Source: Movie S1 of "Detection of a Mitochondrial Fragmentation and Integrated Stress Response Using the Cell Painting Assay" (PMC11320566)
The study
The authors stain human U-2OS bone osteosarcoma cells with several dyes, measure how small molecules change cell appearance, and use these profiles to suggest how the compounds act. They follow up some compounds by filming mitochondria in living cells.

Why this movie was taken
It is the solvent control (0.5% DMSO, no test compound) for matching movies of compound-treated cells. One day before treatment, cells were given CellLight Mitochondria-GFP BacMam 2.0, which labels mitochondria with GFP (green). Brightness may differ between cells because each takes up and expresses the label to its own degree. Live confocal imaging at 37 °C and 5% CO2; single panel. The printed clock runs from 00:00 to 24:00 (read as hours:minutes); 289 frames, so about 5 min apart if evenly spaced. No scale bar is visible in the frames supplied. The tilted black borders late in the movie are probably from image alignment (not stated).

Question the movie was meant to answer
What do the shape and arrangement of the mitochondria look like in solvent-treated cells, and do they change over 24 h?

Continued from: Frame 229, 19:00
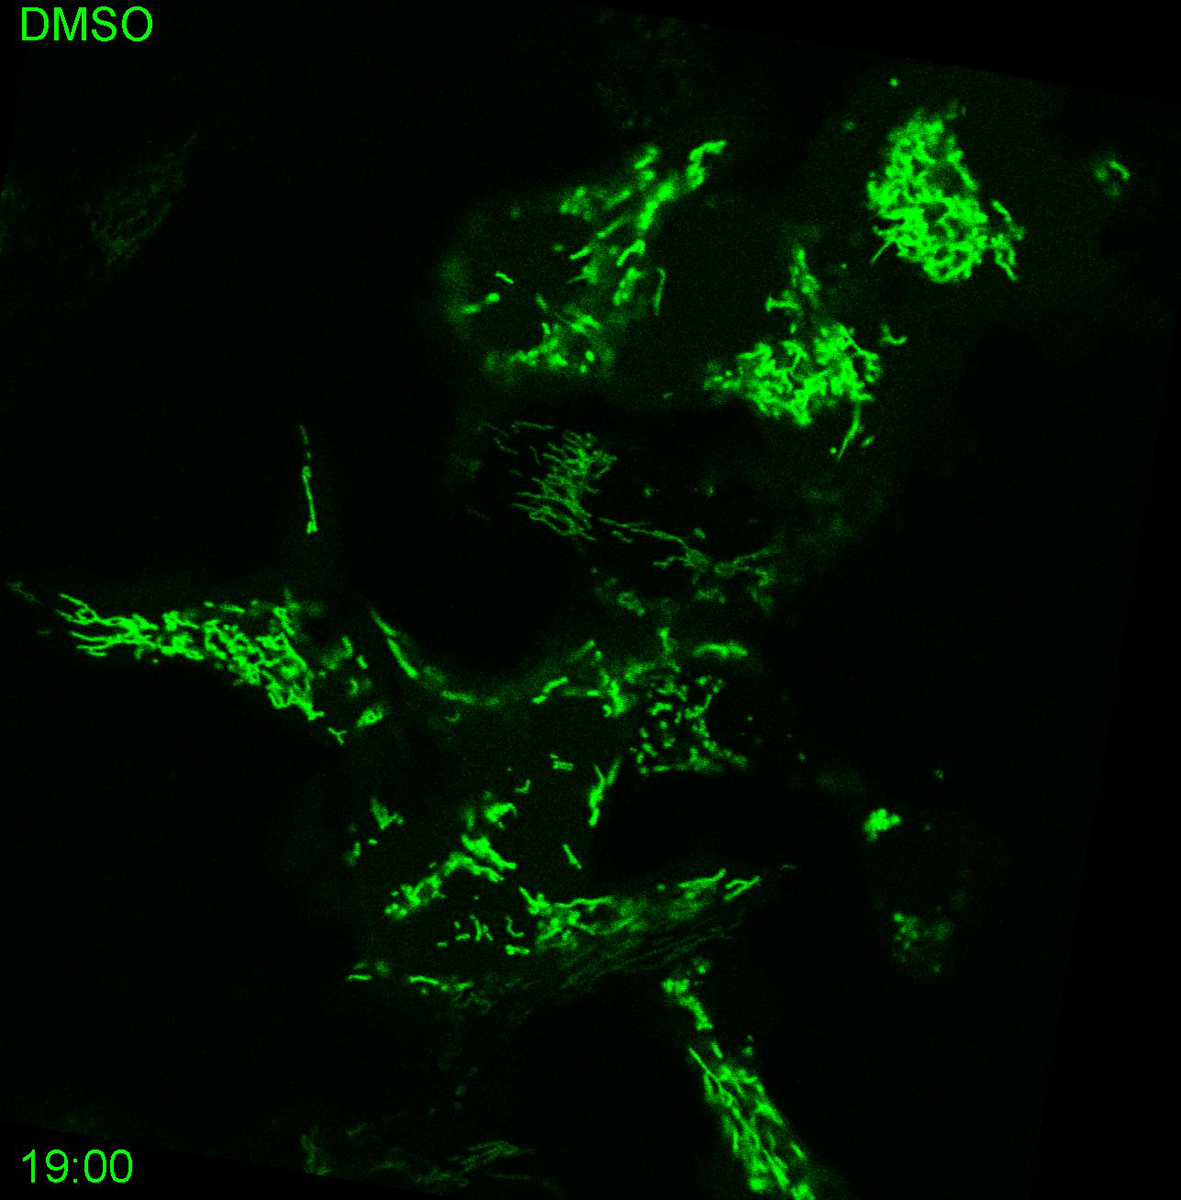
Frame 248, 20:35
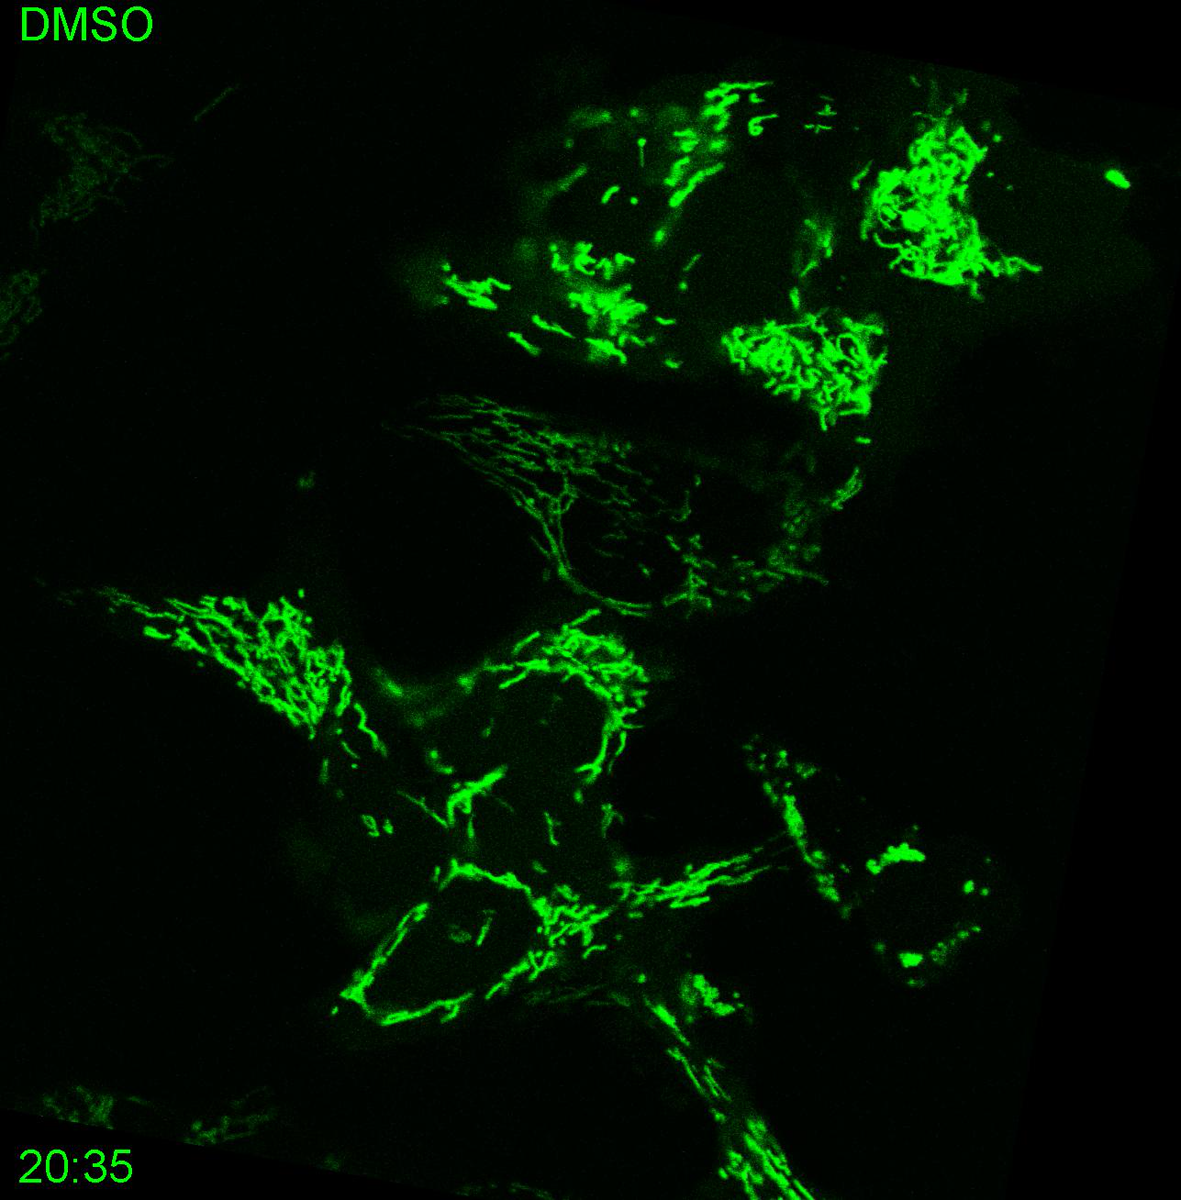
The upper left cell divides. It rounds into a shrinking disc of short, curved mitochondria by 19:10–19:25, with the cage and nuclear exclusion gone. By 19:30–19:35 two separate discs lie where one had been, and by 20:35 both have respread as scattered rods and clumps. The short mitochondria here are therefore a passing feature of division, as in the two lower cells, not a response to DMSO.

The central cell runs fine tubules from its brush along one side of its wide clear area by 19:30–19:50 and cradles it by 20:35, as if outlining the nucleus, though return to focus probably contributes. In the lower group, one daughter outlines its nucleus with elongated mitochondria from 19:15 and the cell above caps its own from 20:05, so tubules are re-forming after division.

The newly fragmented far-right cell leaves the edge of the lower group. Its dots drift toward the clumped body from 20:05 and form a file beside it by 20:35, probably as the cell pulls along the bridge between them. The right-hand neighbour spreads arms around its nucleus at 19:15–19:30, then compacts.

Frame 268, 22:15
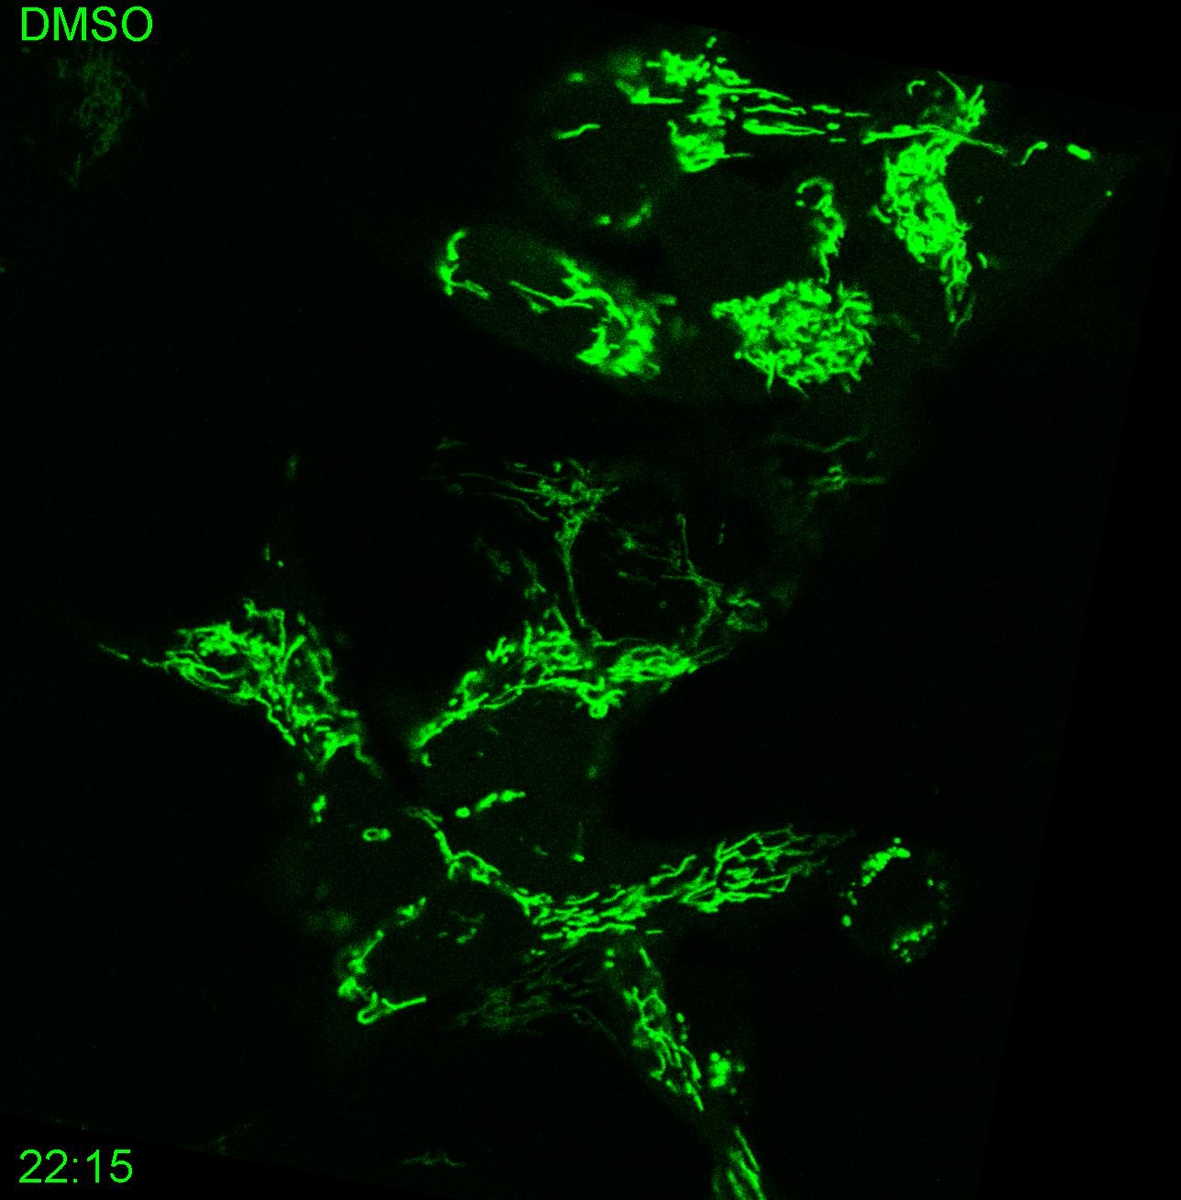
The daughter cells rebuild long tubules after division, so fusion and transport remain effective under DMSO. Four nuclei now lie in the lower group, clearly outlined by 21:15, where there were two at the start. The group's arm toward the far right fills with parallel tubules, lengthening and broadening by 22:15, probably along microtubules in an advancing protrusion. The upper left cell's lower daughter sends tubules toward the right-hand neighbour at 20:50–21:20, then holds long tubules and a compact cluster in an oval body. Its upper daughter, at the top of the group, extends parallel strands toward the far upper right cell by 22:15.

The far-right cells do not recover. The file of punctate mitochondria shortens from 20:45 and is only a blur against the clumped body by 21:05, so that cell probably rounded out of the focal plane. In the clumped body, dots and short pieces ring the round clear space, probably the nucleus, from 20:40. Fission outpacing fusion in stressed cells could explain this, but viability is not reported here.

The central cell shortens its brush but keeps fine strands flanking the nucleus.

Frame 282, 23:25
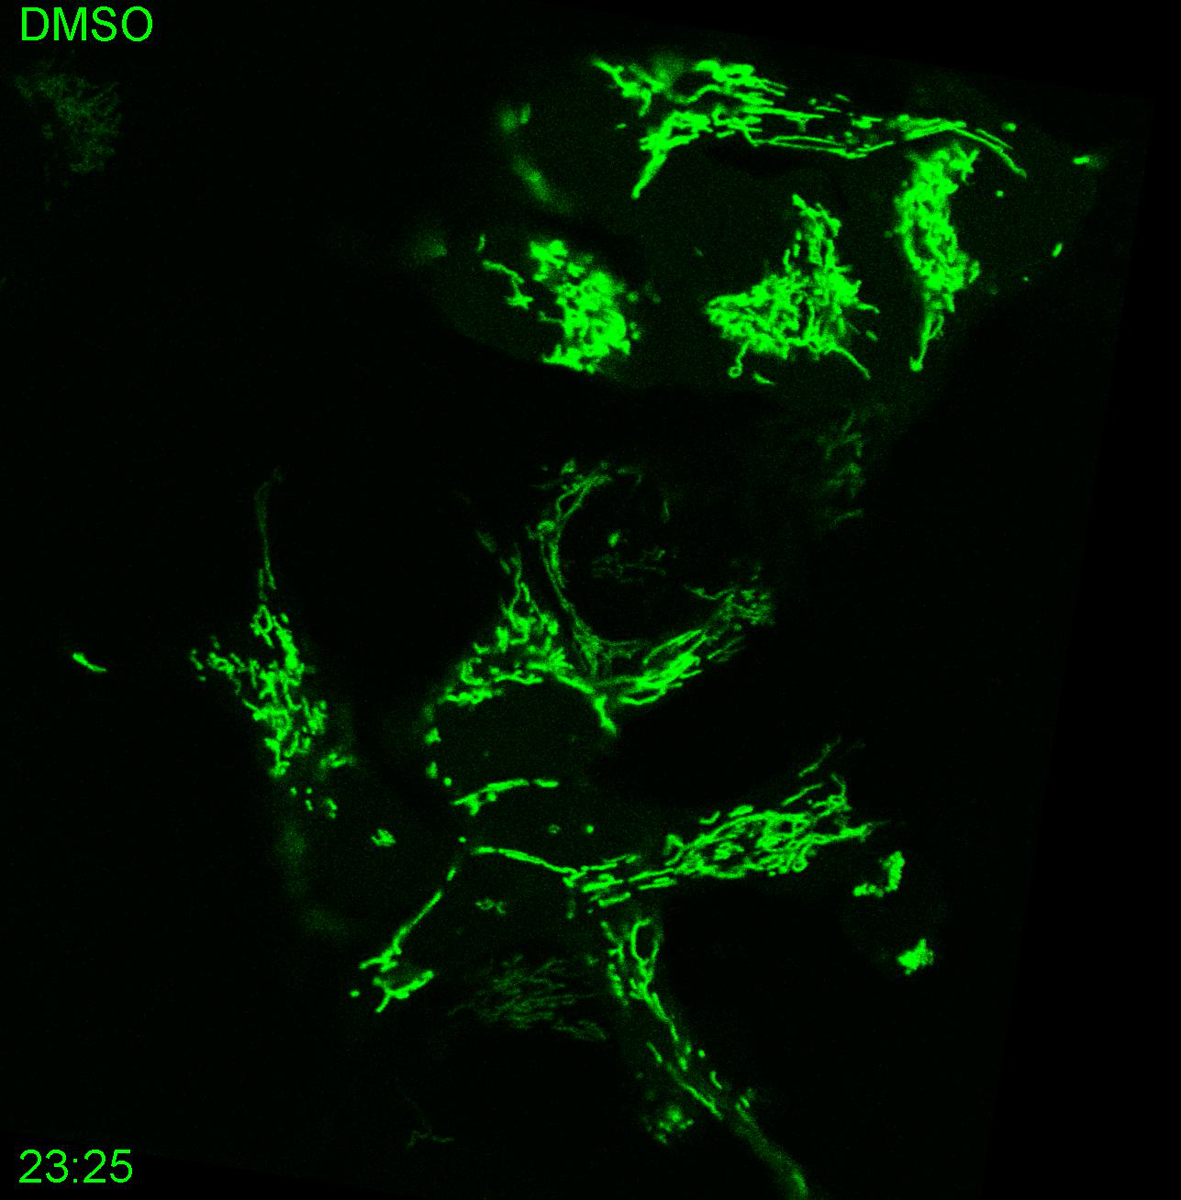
The cells carry out another round of extension and withdrawal under DMSO with tubules still long, so transport and network maintenance persist late in the movie. The far upper right cell sends long tubules down toward the central cell from 22:25, reaches furthest around 22:40–23:00, then draws most of them back by 23:15, leaving a short tail. Microtubule transport into a brief protrusion, then retraction, would explain this. The upper daughter of the upper left cell instead keeps its parallel strands, so that tract is more stable.

The central cell trades its brush for fine tubules curving around its nucleus. Its right-hand neighbour broadens the arm on its nuclear flank, while the lower daughter's outlying cluster blurs, probably from defocus. The left-hand lower cell withdraws its outward tail by 22:40, strands one mitochondrion there, and later sends a thin file upward.

The remaining far-right cell gathers its scattered dots into two clumps by 23:25 as its outline contracts, which suggests a shrinking or rounding cell in decline. The neighbouring arm stays tubular.

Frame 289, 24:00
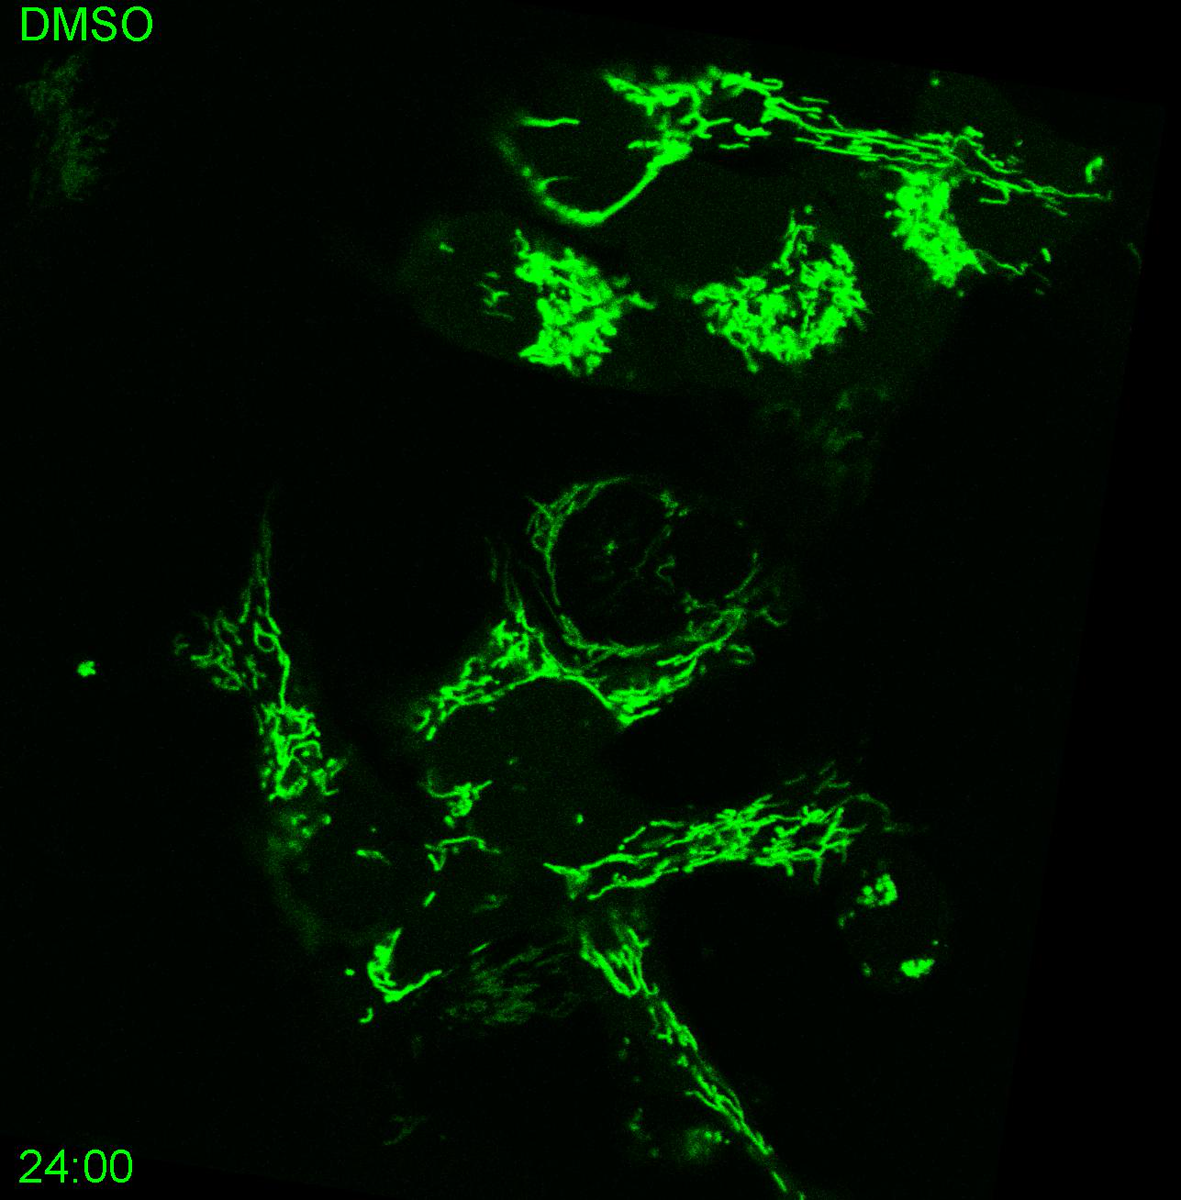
The upper daughter of the upper left cell cradles its nucleus with a continuous mitochondrial arc, so the network is still being remodelled as the DMSO control ends. A short arm reaches along the nuclear rim by 23:40 and meets the pieces on its far side by 23:50, through sliding, fusion or refocusing. Its parallel strands also reach farther outward, probably along microtubules. The far upper right cell withdraws its tail by 23:35 and compacts, and the central cell nearly closes a fine perinuclear ring, with the small clear space still visible beside the nucleus.

In the lower group, the long tubules lining the boundaries between daughter cells break up after 23:40, leaving short pieces. Local fission or a focal shift could explain this, since the arm and downward bundle remain tubular. The contracted far-right cell keeps its punctate clumps.

Over 24 h, most cells changed where their mitochondria lie far more than their lasting form. Three cells divided and passed through a short-mitochondria stage before tubules returned, while the small far-right cells fragmented and did not recover, so the baseline is not uniform.

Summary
Mitochondria in these U-2OS cells form tubules maintained by fusion and fission and probably carried by motors along microtubules as the cells change shape. At 00:00 most cells hold long tubules, around the nucleus or packed to one side. Over 24 h they repeatedly send these tubules into processes and withdraw them: a far-right cell builds a tail by 05:50 and empties it by 07:05, and the central cell extends and retracts a protrusion between 09:30 and 10:55. Three cells divide. The right-hand lower cell rounds at 12:15–12:20 and splits by 13:05, the left-hand lower cell rounds by 13:45 and splits by 15:10, and the upper left cell rounds after 19:00 and splits by 19:30–19:35. Each fills with short, curved mitochondria while round, and long tubules return as the daughters respread; four nuclei lie in the lower group by 21:15 where two had been. The small far-right cells depart from this pattern. Two are reduced to clumps and short pieces by 16:45, a third turns from mesh to dots between 18:35 and 18:55, and none of them visibly recovers. The top cell leaves the focal plane by 03:45.

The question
Solvent-treated cells mostly have tubular mitochondria, arranged as perinuclear rings, one-sided masses or aligned strands in processes. Their arrangement changes over hours, but their general form does not: long tubules are clear at 00:00, 04:05, 17:50 and 24:00. Short pieces appear briefly in dividing cells (12:20, 13:50, 19:15), in some sections over nuclei, and lastingly in the far-right cells. The movie therefore answers the question clearly for general form and for movement, but only partly for fission and fusion rates, because single optical sections, focal shifts and saturation make lengths and connections uncertain. One field without untreated cells cannot show that DMSO has no effect, and matrix GFP does not measure respiration. Treated movies should be compared with interphase cells, since division alone shortens mitochondria.

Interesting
1. The far-right cells lose their tubules while neighbours stay tubular, and one does so within about 20 minutes (18:35–18:55). The last to remain in focus shrinks by roughly a third late on. Local stress, label toxicity, a shared lineage defect or early death could explain this. I am confident of the altered form, not of its cause. Membrane-potential and caspase reporters, compared across label levels and with untreated cells, would test it.

2. Three cells round, fill with short mitochondria and split into two, staying round for about 45 minutes (from 12:15), 85 minutes (from 13:45) and 30 minutes (from 19:00). Fragmentation through CDK1 and DRP1 followed by fusion is known in other cells [PMC8595210]. I am confident of the divisions, less so that DRP1 causes the shortening here. A live DNA dye with faster z-stacks would time the stages; DRP1 inhibition would test the fission step.

3. The upper left cell turns a one-sided mass into a perinuclear cage in under an hour (14:05–14:40), keeps it for about four hours with a partial opening, and loses it as it rounds to divide. Its cage could reflect preparation for division, microtubule reorganisation or a change in cell height. The change is clear, the link to division speculative. Imaging tubulin, centrosome and a cell-cycle reporter together in more cells would show whether cages regularly precede mitosis.

